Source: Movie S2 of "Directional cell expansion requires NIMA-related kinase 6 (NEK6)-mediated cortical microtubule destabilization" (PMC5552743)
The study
The authors ask what NIMA-related kinase 6 (NEK6) does in directional growth of Arabidopsis epidermal cells. They compare wild type with the nek6-1 loss-of-function mutant, whose hypocotyl and petiole epidermal cells are known to form abnormal outgrowths, and film the microtubules lying under the plasma membrane.

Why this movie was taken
It is the mutant counterpart of a wild-type movie. It shows one hypocotyl epidermal cell of a living nek6-1 seedling, filmed before an outgrowth had formed. Microtubules are labelled with the tubulin marker GFP-TUB6, the only marker; the display runs from dark blue to white, apparently a false-colour scale in which brighter means more signal. There is one panel and no drug treatment is mentioned. Images were taken every 3 s, and the printed clock runs from 0 to 297 s. Scale bar 10 µm. The exact microscope settings for this movie are not stated.

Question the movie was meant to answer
How are cortical microtubules arranged in a nek6-1 hypocotyl cell, and how do individual microtubules behave over about 5 min?

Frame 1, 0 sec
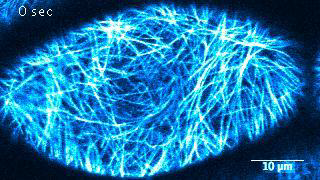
This hypocotyl epidermal cell holds its cortical microtubules against the inner face of the plasma membrane, where GFP-TUB6 is built into them along with native tubulin. In plant cells generally, these polymers form without centrosomes, mostly on existing microtubules. They grow and shrink chiefly at their plus ends, and encounters between them end in bundling, crossing or collapse. The resulting array guides cellulose synthase. Transverse cellulose restrains widening, so turgor mainly lengthens the cell. NEK6 associates with microtubules and can phosphorylate β-tubulin; the movie asks what the array does without it, before any outgrowth appears.

At the start this nek6-1 cell has a dense but patchy array with no single shared direction. Toward one end, thick, probably bundled microtubules run together obliquely to the long axis, and along the lower flank short stretches lie side by side, roughly transverse. In the middle and toward the other end, thinner microtubules cross at many angles, some curving, and several long ones run nearly lengthwise over the others. Bright spots where filaments meet are probably overlaps or bundles, since GFP-TUB6 reports the amount of polymer. Local alignment therefore survives, but is not coordinated across the cell. One frame cannot show which microtubules are growing, shrinking or stable, nor, without wild type, how much of this disorder is due to losing NEK6.

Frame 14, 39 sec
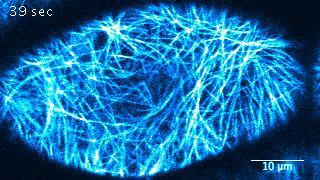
The array is remodelling its thinner microtubules while its thicker strands largely hold their places. The oblique strands toward one end and the long curved bundle below the cell's middle are still recognisable after 39 s. Bundles can outlast their members, though, so this does not show that each microtubule within them is stable.

Between them, the mesh of fine microtubules is redrawn. Several crossing strands fade, the bright V-shaped junction is largely lost, and a sparser patch opens above the curved bundle. There, a thin straight strand becomes distinct late in the interval and reaches the bundle, as others converge nearby. Growth and shrinkage, probably mostly at plus ends, would explain this piecemeal exchange, although local shifts of the cortex out of focus could contribute. Losing NEK6 therefore has not frozen the array, but no shared direction has emerged in these 39 s.

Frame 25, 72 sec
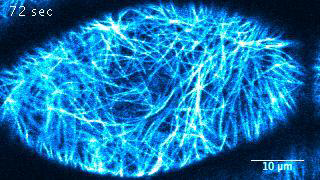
The cell lets part of one cortical microtubule come loose, while bundles elsewhere thicken. In the end away from the oblique strands, a fine straight microtubule lies oblique to the cell axis until 48 s. By 54 to 57 s it has swung steeper about its end near the crosswise strand, and by 69 to 72 s the piece traced there has turned through roughly 80 degrees. Growth cannot turn a filament sideways, so it has probably come off the plasma membrane and is being pushed by moving cytoplasm. It is faint from 60 to 66 s, so its identity across that gap is likely rather than certain; the authors' close-up of this spot (Movie S3) presents it as a microtubule-bending event.

At the opposite end the steep strand brightens into a compact bundle with thin strands meeting it, probably by encounter or branching. The curved bundle and the long, nearly lengthwise strand persist.

Between 51 and 54 s the hazy end loses definition while the middle sharpens and the outline widens. Focus therefore stepped deeper, so the crosswise strand's apparent break-up there cannot be read as depolymerisation.

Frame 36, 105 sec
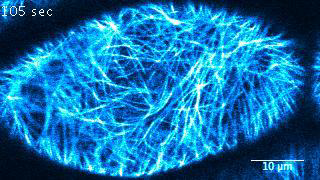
The cell loses sight of its loosened microtubule as cytoplasm moves in beneath the hazy end. At 75 to 78 s the filament still forms a faint arc turned toward the crosswise strand; by 84 s none can be traced there, and a rounded region poor in GFP-TUB6 occupies the spot. It may have shrunk or been carried out of the plane. Between about 78 and 90 s other such regions open, bordered by broad, soft-edged bands much wider than the fine strands. They are probably organelles or vacuole displacing tubulin-bearing cytoplasm, seen because focus still lies slightly deep. Fading of the lengthwise strand's end beside them cannot be read as shrinkage with confidence.

Where filaments stay sharp, remodelling continues. A strand meeting the lengthwise one at a shallow angle becomes distinct by 90 s and brightens, as branching, growth or bundling could produce, and another bundle thickens near the upper flank after about 93 s. The steep bundle keeps its main stretch while the strands below it splay and rearrange. The curved bundle persists. Without NEK6, this cell builds and keeps bundles locally, but no common direction has emerged by 105 s.

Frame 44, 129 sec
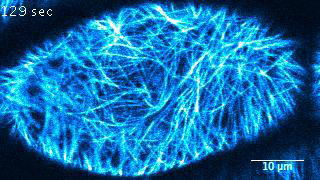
The cell is dismantling part of its long lengthwise strand while a neighbouring one persists. At 105 to 108 s the lengthwise strand carries bright segments on both sides of its shallow-angle junction. From about 117 s these thin and break up, and by 126 s the shallow-angle strand curves smoothly through the junction instead, before its far end also weakens. Because adjacent filaments stay sharp, depolymerisation of some bundle members now explains the fading better than focus alone. The persisting strand may have grown along the old track or been unmasked as its partner was lost.

Elsewhere, the upper-flank bundle resolves into a bright star-like crossing by 126 s, and the steep bundle's bright junction dims while its lower stretch remains. The curved bundle endures, with a curved strand running toward it. In the hazy end the tubulin-poor regions keep changing shape, fitting moving cytoplasm. This nek6-1 cell thus loses bundled polymer as well as fine microtubules, still without a common direction.

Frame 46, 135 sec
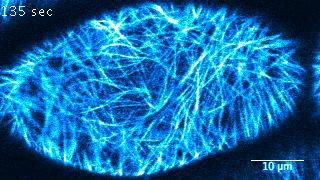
Cytoplasm beneath the cortex is the fastest-moving part of this cell over these 6 s, while the microtubule array barely has time to change. In the hazy end, the rounded tubulin-poor region spreads and loses its outline, and a broad, soft-edged band beside it lengthens by a few micrometres within about 3 s. In Arabidopsis, cortical microtubules typically grow only a few micrometres per minute, so polymerisation could not build that band so quickly. Streaming cytoplasm carrying free GFP-TUB6 around organelles or vacuole fits better, strengthening the earlier reading, though a small focus shift could contribute.

Elsewhere, the curved bundle, the steep bundle's lower stretch and the oblique strands keep their places. The star-like crossing on the upper flank becomes less compact by 135 s, leaving a clearer diagonal strand, perhaps because some overlapping polymer shortened or bundle members separated. The array's mixed directions are unchanged.

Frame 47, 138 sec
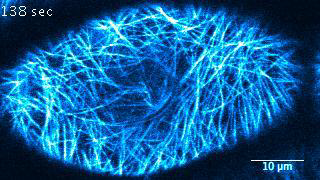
The cell's array probably changed very little in these 3 s. What changed is the depth being sampled, apparently by a shift of the focal plane toward the cell's outer surface. Fine, sharp microtubules now fill the formerly hazy end, while the middle dims and the cell's outline contracts slightly. Growth at a few micrometres per minute would add only a fraction of a micrometre in 3 s, so these microtubules must have been there already. The curved bundle, and the V-shaped junction where fine strands converge on it, still hold their positions faintly, arguing against depolymerisation in the middle. A domed middle should have become sharper as focus moved outward; because it dims instead, the cortex there probably lies lower than its surroundings, as in a shallow dent.

This weakens my earlier allowance for microtubule loss in the hazy end: its tubulin-poor regions and broad bands were mainly cytoplasm beneath an intact cortex. The uncovered array has steep strands side by side along the lower flank but crossing strands above them, so this nek6-1 cell is locally aligned without one shared direction here too.

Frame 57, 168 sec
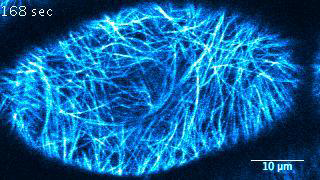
The cell is rebuilding connections between its bundles. Toward the hazier end, the steep bundle's bright junction gives way to one continuous curved strand. By 153 s a short strand runs smoothly from this into the pair of lengthwise strands, but by 168 s it is gone, leaving a bright vertex where the pair meets. About 3 µm vanishes within some 6 s while the pair stays sharp. That is faster than one plus end usually shrinks in other Arabidopsis epidermal cells (about 19 µm per minute, PMC5443160), so the strand was either cut and lost from several ends or partly displaced or hidden. Its appearance was also too fast for ordinary growth, so it was probably partly unmasked or brought into focus.

Near the lower flank, the cluster of crossing filaments persists to about 159 s, then disperses, and a sparser patch opens. Fine strands meanwhile become clearer across the dim middle, still converging on the V-shaped junction, supporting the view that they had not depolymerised. Individual contacts thus turn over within tens of seconds without NEK6, while larger bundles persist and directions remain mixed.

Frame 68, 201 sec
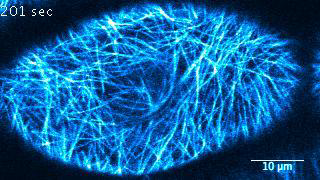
The cell is taking apart the lengthwise pair and replacing it with more crossing strands. The pair stays joined at its vertex until 174 s. By 180 s the vertex has dimmed and the lower strand is broken into short segments, while the upper one remains traceable to about 195 s before weakening. Loss at several points suggests severing followed by depolymerisation, although a slight focus change could speed its apparent disappearance. Staggered loss also shows that the two strands were not stabilised as a unit.

Nearby, the upper stretch of the steep bundle brightens sharply by 180 s, then loosens by 186 s, probably as microtubules briefly overlapped. From there, a gently curved strand becomes distinct from about 186 s and links into a longer, roughly lengthwise path by 195 to 201 s, crossed by newly distinct steep strands. Growth or bundling could produce this. The curved bundle and V-shaped junction endure, so this nek6-1 cell exchanges long tracks without aligning its array.

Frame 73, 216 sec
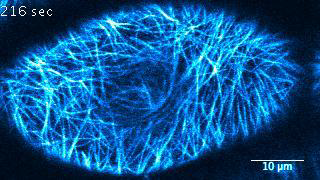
The cell is rerouting the lengthwise path formed in the previous interval. At 201 s the path rises obliquely toward the upper flank. By 210 s that stretch has weakened, while the strand coming from the nearby cell end brightens. By 216 s this strand forms one thick, smooth curve that bends steeply into the mesh. Microtubules probably joined by shallow-angle encounter and bundled, some following a steep track already there; growth alone could extend it only about 1 µm.

Beyond the curved bundle, a short crossing strand brightens by 207 to 210 s and stays joined to a lasting bright junction, while the neighbouring oblique bundle loosens.

The middle dims abruptly between 213 and 216 s while the outline contracts and the hazier end sharpens, with the V-shaped junction and curved bundle still in place. This repeats the pattern at 138 s, so focus moved outward again rather than polymer being lost, and it again places the middle of the cortex lower than its surroundings. Directions remain mixed in this nek6-1 cell.

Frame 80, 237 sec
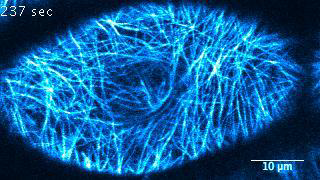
The cell assembles a tight hook by joining one of its thick strands to a steep one beside it. Until 228 s the bundle from the nearby cell end runs mainly toward a bright vertex, although a faint strand already leaves it just short of that point by 222 s. By 231 s this branch is bright and straight; by 237 s it meets a steep strand whose lower part was already visible, and together they make one smooth hook. The bright front advances more than 1 µm in about 6 s, fast for growth alone, so brightening along existing or partly hidden microtubules probably contributed. A thinner link to the vertex persists, so the whole bundle did not swing away, but some sideways bending cannot be excluded. Beyond the vertex, another strand becomes traceable several micrometres toward the middle, probably by growth or bundling.

Below, a steep strand loses its upper stretch after about 222 s while neighbours stay sharp, fitting depolymerisation. At the opposite side, the bright crossing becomes a thicker steep strand. The V-shaped junction and curved bundle persist. Strongly curved tracks thus form in this nek6-1 cell without clear evidence here that a microtubule detached.

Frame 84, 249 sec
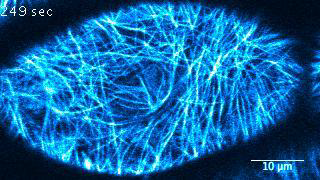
The cell probably makes little real change to its array here; the abrupt change between 246 and 249 s is mainly in the depth sampled. Several gently curved microtubules become distinct together across the middle, running side by side to the arm of the V-shaped junction. They were already faintly visible, and simultaneous growth could not explain their common sharpening. Meanwhile the nearby cell end grows hazy, diffuse GFP-TUB6 fills the pocket between the V and the curved bundle, and the outline widens slightly.

These changes suggest that focus moved deeper, sampling cytoplasm at that end but reaching cortex in the middle. This is the reverse of the steps at 138 and 216 s and supports a middle that lies slightly lower than its surroundings.

The hook keeps its form, its shaft drifting sideways by about half a micrometre by 246 s while its lower end stays put, so it is only slightly mobile. Near it, a curved strand extends about 2 µm to a crossing by 249 s, too fast for growth alone, so it was probably partly unmasked. The V-shaped junction, curved bundle and far bright crossing persist. The middle is locally aligned, but this nek6-1 cell still has no common direction.

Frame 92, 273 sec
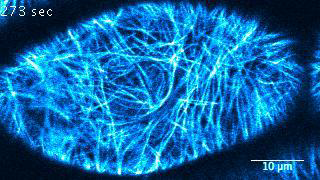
The cell is breaking up its curved strand near the hook while consolidating a steep strand beside it. Until 258 s the curved strand runs unbroken to its crossing. It then fades in its middle, and by 270 to 273 s only separate end pieces remain. A second strand, leading into the curved bundle, loses about 2 µm by 261 s. Loss from inside a strand suggests severing followed by depolymerisation, but moving cytoplasmic haze at that end makes this less certain and could also explain why the hook is no longer distinct.

The steep strand meanwhile becomes brighter and continuous through both crossings by 264 s, probably through bundling or growth along its track. In the middle, side-by-side microtubules give way to a straighter fan converging on the persistent V-shaped junction. Toward the far end, a faint lengthwise strand brightens across steep neighbours. Without NEK6, bundles here form and fail side by side, and even the middle's local alignment is temporary.

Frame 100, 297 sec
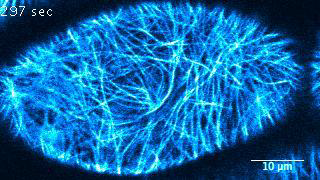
The cell ends the movie still remodelling its array, including by joining existing strands. Beyond the curved bundle, the oblique strand that ran mainly into steep neighbours connects, by about 285 to 297 s, into a smooth curve sweeping toward the lower flank. This path is many micrometres long, so bundling or alignment of existing microtubules fits better than growth of one. Nearby, the short crosswise strand sends out a thin tip by about 2 µm between 285 and 297 s. That is near the plus-end growth rate in other Arabidopsis epidermal cells (about 7 µm per minute, PMC5443160), making this a good candidate for growth. Its other end, which overlaps an oblique bundle, seems to lose some 3 µm around 282 s, too abrupt for the slow minus-end loss of treadmilling.

At the hazy end, the thick strand fades after 285 s and tubulin-poor pockets reshape around a narrow band, probably cytoplasm; depolymerisation there remains uncertain. The long lengthwise strand also weakens on that side.

The curved bundle and V-shaped junction persist. Over 297 s, this nek6-1 cell combines dynamic microtubules with lasting bundles and local alignment, without one shared direction. The companion wild-type cell is far better aligned, mostly steep to its long axis, but one cell of each cannot establish the cause.

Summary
In this nek6-1 hypocotyl cell, cortical microtubules assemble beneath the plasma membrane, where such arrays normally guide cellulose synthesis. At 0 s the array was dense, locally bundled and mixed in direction. By 39 s its fine mesh had been redrawn around longer-lived strands. From 48 to about 72 s one microtubule near the hazier end swung through roughly 80 degrees and bent, probably detached and pushed by cytoplasm, and by 84 s it was lost from view. A long lengthwise strand broke up at about 117 to 129 s, and another pair at 174 to 195 s; loss at several points suggests severing followed by depolymerisation. Meanwhile, strands joined into new paths at 201 to 216 s and 285 to 297 s, and into a hook at 231 to 237 s, probably mostly by bundling. The curved bundle kept its place, with fine strands converging on it. Abrupt changes at 54, 138, 216 and 249 s were steps in focal depth, and slower changes in the hazy end were mostly moving cytoplasm. The lower flank kept side-by-side, roughly transverse strands, but the whole array never aligned.

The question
The movie answers this largely for arrangement and only partly for behaviour. Directions are mixed throughout. On an alignment scale from 0 (none) to 1 (perfect), this cell scores about 0.1, while the wild-type cell of the companion movie scores about 0.5, with strands mostly 60 to 80 degrees from its long axis. Local alignment is also lower, and the pattern changes slightly faster: after 45 s frames still correlate at 0.57 to 0.59 here and 0.67 to 0.69 in wild type. Fine microtubules turn over within tens of seconds, and bundles form and fail. One late tip grows near the rate known from other epidermal cells. However, overlap, focus steps and moving cytoplasm prevent reliable tracking of most ends, so growth, shrinkage and severing rates remain unknown. A persistent bundle need not contain stable microtubules. One cell of each genotype fits a role for NEK6 but cannot prove it.

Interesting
First, one microtubule swings and bends in the plane at 48 to 78 s, and the authors show it as a bending event. Weak anchoring plus cytoplasmic pushing is the likely reading. In other work NEK6 is credited with helping remove aberrant microtubules (PMC13714603), so such filaments might linger without it. Confidence is moderate, because the filament is faint midway. Counting detached microtubules in both genotypes, and disrupting actin to slow streaming, would test this.

Second, strands arc around the middle and fine ones converge on the arc. At each focus step the middle sharpens when the hazier end blurs, and the reverse, so the middle probably lies lower, as a shallow dent. In ABA-treated hypocotyls, outgrowths form mid-cell and their microtubules are curved and whorled, partly as in nek6 mutants (PMC4464343). Whether this arc marks a future outgrowth is speculative; Z-stacks with a membrane marker, then hours of following the same cell, would test it.

Third, the lower flank is transverse but the upper flank is not, whereas both flanks of the wild-type cell are steep to transverse. I am fairly sure of the pattern, although sloping surfaces foreshorten strands. Measuring orientation on unrolled surfaces in many cells of both genotypes would show whether losing alignment on one side precedes outgrowth.

